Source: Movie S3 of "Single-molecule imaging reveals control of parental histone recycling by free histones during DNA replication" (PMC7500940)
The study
The authors assemble nucleosomes carrying one fluorescently labelled Xenopus histone on single lambda DNA molecules, tether the stretched DNA by both ends to glass in a microfluidic channel, add cell-free Xenopus laevis egg extracts, and follow the histones by TIRF microscopy.

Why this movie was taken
It belongs to a set (S3 to S7) in which differently labelled histones are filmed during DNA licensing, the step before replication, in high-speed supernatant (HSS) of eggs, which contains unlabelled native histones. Here the label is Cy5 on histone H2A (K119C), shown in yellow. A single channel is described; DNA and replication forks are not marked. There are no cells in view. The movie covers 3 to 14 min of HSS incubation; 1 s of movie is 2.8 min. The methods give 11 s between frames, but 43 frames over 11 min suggests about 15 s, so the interval is unsure. Scale bar 2 µm.

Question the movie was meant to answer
How do the position and brightness of the labelled H2A signals on the DNA behave over time in HSS?

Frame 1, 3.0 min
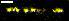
The system is a single lambda DNA molecule of about 48 kb, held stretched by its two ends and wrapped at intervals into nucleosomes. In each nucleosome an H3-H4 tetramer is flanked by two H2A-H2B dimers, and here Cy5 on H2A reports those outer dimers. The surrounding HSS supplies licensing factors (from other work, ORC, Cdc6 and Cdt1 load MCM2-7) but does not normally start replication. It also carries histone chaperones and unlabelled histones, so a labelled dimer can be swapped for a dark one while the nucleosome survives. Sliding would move a signal along the DNA, whereas exchange or eviction would dim it in place; bleaching of Cy5 would look the same as loss.

After 3 min in extract, the DNA still carries plenty of labelled H2A, lined up along roughly 9 µm, which fits a single extended molecule. The nucleosomes sit in several bright clusters, with the largest at one end and a weakly labelled stretch beside it. Each cluster probably holds several nucleosomes that the optics cannot separate. The weak stretch may have been sparsely loaded, or may have lost H2A before filming began; with the DNA unmarked, this frame cannot tell.

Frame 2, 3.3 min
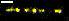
The labelled H2A stays on the DNA over these 15 s or so, and most of the change probably comes from the molecule moving rather than from histones leaving. Tethered only at its ends, the DNA jiggles thermally and carries its nucleosomes with it. The middle clusters shift by only about 0.1 to 0.2 µm toward the largest cluster and keep their order, which gives no sign that nucleosomes slide past one another.

The weakly labelled stretch now shows two distinct H2A spots beside the middle cluster, so part of it was not empty, as the earlier note suggested it might be. Its gain is modest, under a fifth, and the extract's own histones are dark, so deposition from that pool cannot explain it. More likely this segment moved closer to the glass, into stronger TIRF excitation, or blurred less. Rebinding of a released labelled dimer is possible but less likely.

The other groups dim at the same time: the cluster at the opposite end by nearly a fifth, and the largest cluster and the one beyond the middle by about a quarter. One frame cannot separate dimer loss or bleaching from flicker.

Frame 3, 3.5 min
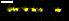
The nucleosomes still hold their labelled H2A, and the DNA's own motion again explains most of the change. The inner clusters all shift slightly, by no more than about 0.2 µm, back away from the largest cluster and in the same order, while the largest one stays put, probably because it lies near a tether. Nucleosomes sliding independently would not be expected to move together like this, whereas a slack segment of DNA would carry them as a group.

The cluster beyond the middle one, which had dimmed by about a quarter, is back almost to its first brightness. That argues against its dimming having been dimer loss or bleaching, since the extract's histones are dark; changing distance from the glass, or focus, is more likely. The H2A cluster at the far end has only sharpened and spread into its neighbour: its total signal stays about 15% below its first level, so a small loss there remains possible. The two spots in the weakly labelled stretch have blurred into one without losing signal, which fits motion rather than exchange.

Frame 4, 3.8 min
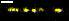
The nucleosomes keep their places, and most of their labelled H2A, over this interval. The middle clusters move by no more than about 0.1 µm and do not return from their earlier group shift, so the slack DNA carrying them has probably settled for the moment. Their changed outlines are within flicker.

At the end opposite the largest cluster, the H2A signal now resolves into three spots about 0.4 and 0.6 µm apart. That supports the guess that clusters contain several nucleosomes, or small groups of them. If the DNA is evenly stretched, these spacings are roughly 2 to 3 kb. Less motion blur is a likelier cause than nucleosomes sliding apart, because the group as a whole has not spread. This end has also dimmed by about 15%, for which loss of a few dimers, bleaching or flicker would serve equally.

The weakly labelled stretch has dimmed by about a fifth, leaving one faint patch where two spots stood at 3.3 min. Chaperone-assisted exchange of labelled dimers for dark ones would do this, but so would bleaching or that segment drifting from the glass. It is a first candidate for lasting loss, not yet proof of it.

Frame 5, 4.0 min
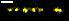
One group of labelled H2A has probably dropped out, or joined its neighbour, near the end opposite the largest cluster. Of the three spots there, the outer two stay within about 0.1 µm of their places, but the middle one has given way to a dark gap. Removal of labelled H2A-H2B dimers by histone chaperones would dim it in place like this, and so would eviction of whole nucleosomes or Cy5 bleaching. The DNA could instead have carried this group about 0.4 µm into the inner spot. This end has dimmed and recovered once already, so the gap must persist to count as loss.

The weakly labelled stretch shows why: its H2A has brightened again, with a distinct spot beside a fainter one. Its earlier fading, my first candidate for lasting loss, therefore now looks more like flicker. The remaining nucleosome clusters keep their order and positions to within about 0.1 µm, with no sign of sliding.

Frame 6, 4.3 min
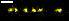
The nucleosomes keep their order along the DNA, and the apparent loss I flagged near the end opposite the largest cluster now looks less convincing. There, the outermost H2A signal has brightened and broadened about 0.5 µm inward, partly refilling the gap. Dark extract histones cannot restore Cy5 signal, so at least part of that labelled H2A was probably still on the DNA, hidden by its motion or distance from the glass.

The better candidates for H2A-H2B exchange are now the cluster between the middle one and the opposite end, which has shrunk and lost about a third of its signal in place, and the inner part of the largest cluster, which has lost about half while its outer part is unchanged. In other work nucleoplasmin stores H2A-H2B in Xenopus eggs (PMC5738438), and Nap1 also removes dimers, though slowly from a fully wrapped nucleosome (PMC10287947). Chaperones like these could be taking labelled dimers one at a time from these multi-nucleosome groups, leaving the remainder visible. Bleaching or flicker would look alike, and the weakly labelled stretch has brightened over the same interval, so the dimming is not uniform. Most cluster centres move by only about 0.1 µm, giving no sign of sliding.

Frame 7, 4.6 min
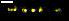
The largest nucleosome cluster has now lost much of its visible labelled H2A, about half in one interval, the strongest drop so far. A modest inner spot and a faint outer patch remain where the outer part was brightest 15 s or so ago. The three inner clusters keep their brightness and the opposite end dims only slightly, so uniform bleaching or weaker excitation cannot explain it. Chaperones could have removed several H2A-H2B dimers, or whole nucleosomes may have been evicted. Local bleaching or this segment lifting from the glass remains possible, although I guessed that it lies near a tether, where large excursions are less likely. Only persistence will show loss.

Toward the opposite end, three H2A spots are resolved again, about 0.5 µm apart, so the missing middle group was probably flicker rather than exchange. The cluster beyond the middle one has not regained the third of its signal that it lost in the previous interval, so partial dimer loss there stays possible. The clusters keep their order and mostly shift by about 0.1 µm, giving no sign of nucleosome sliding.

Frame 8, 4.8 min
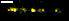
The largest nucleosome cluster stays depleted of labelled H2A for a second interval: its inner spot persists while its outer part is only a faint patch. This strengthens the case for lasting dimer exchange or eviction there, although local bleaching remains possible.

A new candidate is the nucleosome pair between the middle cluster and the opposite end, which has faded to a diffuse haze. Both neighbours stay bright, so uniform bleaching is ruled out. Chaperones may have taken several H2A-H2B dimers, but the spread-out signal also fits DNA moving or lifting from the glass.

Between the middle and largest clusters, one H2A group now appears as a faint patch near its old place and a compact spot about 0.4 µm farther toward the largest cluster. That is roughly 2 kb in 15 s, faster than remodelers typically slide nucleosomes in other work. More likely, local DNA motion separated two overlapping groups, perhaps with some dimer loss from the inner one.

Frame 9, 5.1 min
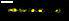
The H2A group between the middle and largest clusters did not slide away. Its compact spot, which stood about 0.4 µm nearer the largest cluster, is gone, and one bright, short group again sits near the old place. A return within about 15 s fits slack DNA carrying nucleosomes back and forth. The recovered brightness weakens my suggestion that the inner part had lost dimers, since the extract's histones are dark.

The pair beyond the middle cluster has partly sharpened from haze into two weak H2A spots, so some of its nucleosomes still hold labelled dimers. It remains at about half its first signal, and partial exchange stays possible.

The largest cluster shows no recovery for another interval: a small inner spot with a faint outer arc, about a third of its early signal. It remains the best candidate for dimer exchange or nucleosome eviction, though local bleaching is not excluded. The middle cluster has narrowed and dimmed by about a quarter, to its lowest level so far. At the opposite end, the three spots have blurred together without clear loss. Added up, the DNA now carries about 60% of the labelled H2A signal it had at 3.0 to 3.5 min, so behind the flicker there is a steady net decline, from exchange, eviction, bleaching or a mixture.

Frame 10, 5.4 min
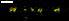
The DNA loses about a third of its remaining labelled H2A signal over this interval, with every group dimming except the largest cluster. The middle cluster falls by half but stays in place. The group between it and the largest cluster is now two weak spots about 0.4 µm apart, centred where it was, so this looks like a multi-nucleosome group partly depleted or better resolved, not sliding. In the pair beyond the middle cluster, the spot nearer the opposite end has vanished and well over half the signal has gone; the other spot has moved by about 0.15 µm. The cluster at the opposite end also falls by about a third.

Chaperones removing H2A-H2B dimers from several nucleosomes would produce this. However, simultaneous dimming over micrometres also fits the slack DNA lifting from the glass, and bleaching may contribute, so the drop must outlast several frames to count as loss.

The largest cluster gains about a fifth and its shape fills out, so a little of its label had been hidden. It still holds less than half of its early signal almost a minute after the drop at 4.6 min. Dark extract histones cannot restore Cy5, and so far little has come back, which keeps lasting loss of dimers or nucleosomes there as the better reading.

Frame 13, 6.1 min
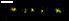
The DNA holds only about a third of its first labelled H2A signal, and the drop at 5.4 min has not reversed, so much of it probably was loss rather than flicker. Of the two spots between the middle and largest clusters, which blurred into one patch and then narrowed, a single compact spot remains, with about half the signal the patch had 15 s earlier. It is probably the one nearer the largest cluster, shifted about 0.2 µm that way, and the largest cluster has moved outward by a similar amount. Moving together suggests the DNA carried both, rather than nucleosomes sliding. The missing spot fits dimer exchange, eviction or bleaching, although it could have merged with its neighbour.

At the opposite end, the outermost H2A signal has faded, while the inner edge of that cluster stays in place, and its total falls by more than a quarter. This directional shrinkage fits stepwise dimer removal better than random flicker, though outer label there has recovered before.

The middle cluster is compact again, but its total signal dips further and returns only to the level of 5.4 min, about half that of 5.1 min. Sharper focus can explain its look; its missing half may well be exchanged. The neighbouring pair remains one dim spot, its partner lastingly absent, which strengthens the case for loss there.

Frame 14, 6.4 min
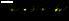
Two nucleosome groups now show much less labelled H2A, each down by about 60% in one interval, but the drop is selective and not yet proven loss. The middle cluster has faded to a faint smear in place. The cluster at the end opposite the largest one has shrunk to a single dim spot toward its outer side. I read its earlier fading as stepwise removal from the outside, but label surviving there while the inner part disappears argues against that order. Chaperones may have taken H2A-H2B dimers from both groups; local bleaching or DNA lifting from the glass would look alike. With this drop the DNA carries about a fifth of its first H2A signal.

Between them, the remaining spot of the dim pair has sharpened in place with its total signal unchanged, so its nucleosomes kept their labelled H2A while both neighbours lost most of theirs; its partner is still missing. That contrast rules out uniform bleaching as the sole cause.

The largest cluster separates into two groups about 0.5 µm apart. The inner one shifts only about 0.2 µm, within earlier DNA motion, so sliding is not needed.

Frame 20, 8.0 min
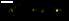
The DNA has probably lost the labelled H2A from a whole nucleosome group: the remaining spot of the dim pair, beyond the middle cluster. That H2A was bright at 6.4 min, fell to about half within about 15 s, held in place, then vanished near 7.5 min and has stayed absent for about half a minute. Loss in two drops, without drift, fits H2A-H2B dimers leaving one or a few nucleosomes in turn, probably by chaperone-assisted exchange for dark ones; eviction or stepwise Cy5 bleaching would look alike. Sliding is unlikely, because neither neighbouring cluster gains a lasting signal.

In the largest cluster, the broad H2A signal shrinks to one compact spot that appears first at the outer site, then about 0.5 µm inward. Both sites already held H2A at 6.4 min, so the two groups probably alternate in visibility.

The middle cluster stays at the low level it reached at 6.4 min, so that fading was lasting but not complete. The surviving spot at the opposite end also holds, with no return of the signal it lost at 6.4 min. The group between the middle and largest clusters dims only late, which is not yet loss.

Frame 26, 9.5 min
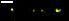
The DNA shows no clear new loss of labelled H2A over this interval: the remaining nucleosome groups keep their places while the emptied sites stay empty. Beyond the middle cluster, the vanished spot has not returned lastingly for about two minutes, longer than the earlier flickers. This strengthens the case for H2A-H2B exchange or eviction there, though bleaching of its last few dyes could look the same.

At the opposite end, H2A has stayed essentially a single group where three spots once stood. Its brightness falls and returns, so some labelled dimers survive, but the persistent absence of neighbouring spots suggests they were lost.

The group between the middle and largest clusters brightens, fades and recovers, so its late dimming at 8.0 min was not loss. The largest cluster briefly resolves into two bright spots about 0.5 µm apart, supporting two lasting H2A groups that vary in visibility. The middle cluster and its neighbour wander only about 0.1 to 0.2 µm without net drift, giving no sign of nucleosome sliding.

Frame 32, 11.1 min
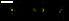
The largest cluster has probably lost most of its labelled H2A, mainly from its inner group. The bright inner site went dark within about 15 s of 9.5 min and has not refilled for more than a minute, while weak H2A persists close to the outer site. The inner group did not simply slide into the outer one, because the combined signal falls by about three quarters at once. Rapid chaperone-assisted removal of several H2A-H2B dimers or nucleosome eviction would fit, as would local bleaching. However, this cluster has recovered before, and the two weak spots now about 0.3 µm apart could be both groups, dimmed and carried outward by the DNA.

The middle cluster almost disappears at 10.3 min, then regains most of its earlier signal as a more diffuse patch, so that dip was flicker and it is at most a weak candidate for loss. The group beside it flickers but is bright again, shifted about 0.2 µm, within earlier DNA motion. At the opposite end, H2A fades for about a minute and recovers, so its dimers were not lost. The previously emptied site beyond the middle cluster remains empty.

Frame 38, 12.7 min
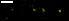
The end of the DNA opposite the largest cluster is probably losing its remaining labelled H2A. Its single group is bright until 11.4 min, then fades in place over about a minute to a barely visible spot, while the other three groups stay brighter, so uniform bleaching cannot explain it. Gradual removal of H2A-H2B dimers would fit, but local bleaching or drift from the glass remains possible, and this group has recovered from similar fading before.

The middle nucleosome cluster is bright again from 11.6 min, which confirms that it still holds labelled dimers. In the largest cluster one spot repeatedly dims and returns at almost the same place, so some label is held there, but even at its brightest the cluster has less than half of its signal at 9.5 min. Its inner site stays dark, so loss there remains plausible.

The emptied site beyond the middle cluster has no lasting signal after about five minutes, strengthening the case for loss. The surviving clusters wander no more than about 0.2 µm without net drift, giving no sign of sliding.

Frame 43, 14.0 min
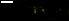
The DNA has probably lost its last visible labelled H2A at the end opposite the largest cluster. That group stays weak but in place until 13.2 min, then vanishes within about 15 s and remains absent for the final half minute. Gradual fading with a final drop fits removal of the last H2A-H2B dimers, though bleaching of a last dye or two would look alike, the absence is brief, and a faint remnant could fall below what the compressed movie shows.

The largest cluster holds its place within about 0.2 µm while its H2A fades, partly recovers and nearly disappears at 14.0 min. The middle cluster keeps its signal then and the group beside it dims by less than a fifth, so a shared drop in excitation or focus is not the main cause; the cluster has flickered like this before, so it is not yet loss. Those two groups wander by up to about 0.3 µm without lasting drift.

Over 11 min, labelled H2A has mostly dimmed in place rather than slid, to less than a tenth of its first signal. H2A alone cannot separate dimer exchange from whole-nucleosome eviction or bleaching. Companion movies of the set help: over the same time labelled H2B on another DNA falls even lower, while labelled H3 and H4 keep about two thirds to three quarters, which favours selective loss of H2A-H2B dimers.

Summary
Nucleosomes on one tethered lambda DNA carry Cy5-H2A in their outer H2A-H2B dimers, while HSS supplies chaperones and dark histones that can replace them. At 3.0 min labelled H2A lies in several bright clusters, probably multi-nucleosome groups, along about 9 µm. The groups flicker and jiggle with the DNA, but beneath this the total falls to about 60% by 5.1 min and about 20% by 6.4 min, then declines more slowly to less than 10% at 14.0 min. Some fadings reverse; the large ones mostly do not.

The largest cluster halves at 4.6 min. The middle cluster halves at 5.4 min and drops again, with the opposite end, at 6.4 min. The site beyond the middle cluster empties near 7.5 min after two drops and gains no lasting signal again. The largest cluster's inner site darkens after 9.5 min, and the opposite end fades from about 11.4 min and vanishes after 13.2 min. At 14.0 min two weak groups and a trace of the largest cluster remain. Dimers probably left piecemeal, by chaperone-assisted exchange.

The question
Labelled H2A loses brightness while its groups keep their order and nearly their places: compare 3.0 and 5.1 min with 8.0 and 14.0 min. Half the signal is gone in little over two minutes, unevenly between sites. I saw no long-range sliding. The two surviving groups end 0.3 to 0.5 µm nearer the largest cluster than at 5.1 min, but they shift at different times, near 6 min and after about 10 min, and the opposite end does not follow, so stage drift does not explain it. The first shift comes as one of two spots disappears, so selective loss can mimic movement.

This movie alone cannot name the cause. Companion movies serve as partial controls: labelled H2B falls to a few percent by 14 min, whereas H3 and H4 keep about two thirds to three quarters, including an H3 that carries Cy5. That favours loss of H2A-H2B dimers, with H3-H4 largely left behind, over whole-nucleosome eviction or bleaching. Each movie shows one DNA, and frame numbers and perhaps display scaling differ, so the rates are not firm.

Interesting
1. The weakly labelled group between the middle and largest clusters keeps its starting signal to 5.1 min, while the other groups lose about 40 to 70%, and it still has about a third at 14.0 min. Sparse nucleosomes might be less open to chaperones, or it may be chance. Low confidence. Test: relate loss to local nucleosome number across many DNAs, with an H3 label in a second colour.

2. Neighbouring groups differ in persistence: one site empties by about 7.5 min while groups beside it last to 14.0 min. Starting nucleosome number, DNA sequence or chaperone access could matter, as could chance. The difference is fairly certain, its cause is not. Test: map retention across many DNAs, with bleaching-step counts and chaperone-depleted extract.

3. Loss over minutes is fast for Nap1 alone, which removes dimers from fully wrapped nucleosomes over hours in the cold (PMC10287947). Nucleoplasmin, the H2A-H2B store of Xenopus eggs (PMC5738438), remodelers or abundant free histones may speed it up. This is a guess. Test: deplete each, or remove ATP, and compare the decay of H2A with that of H3.

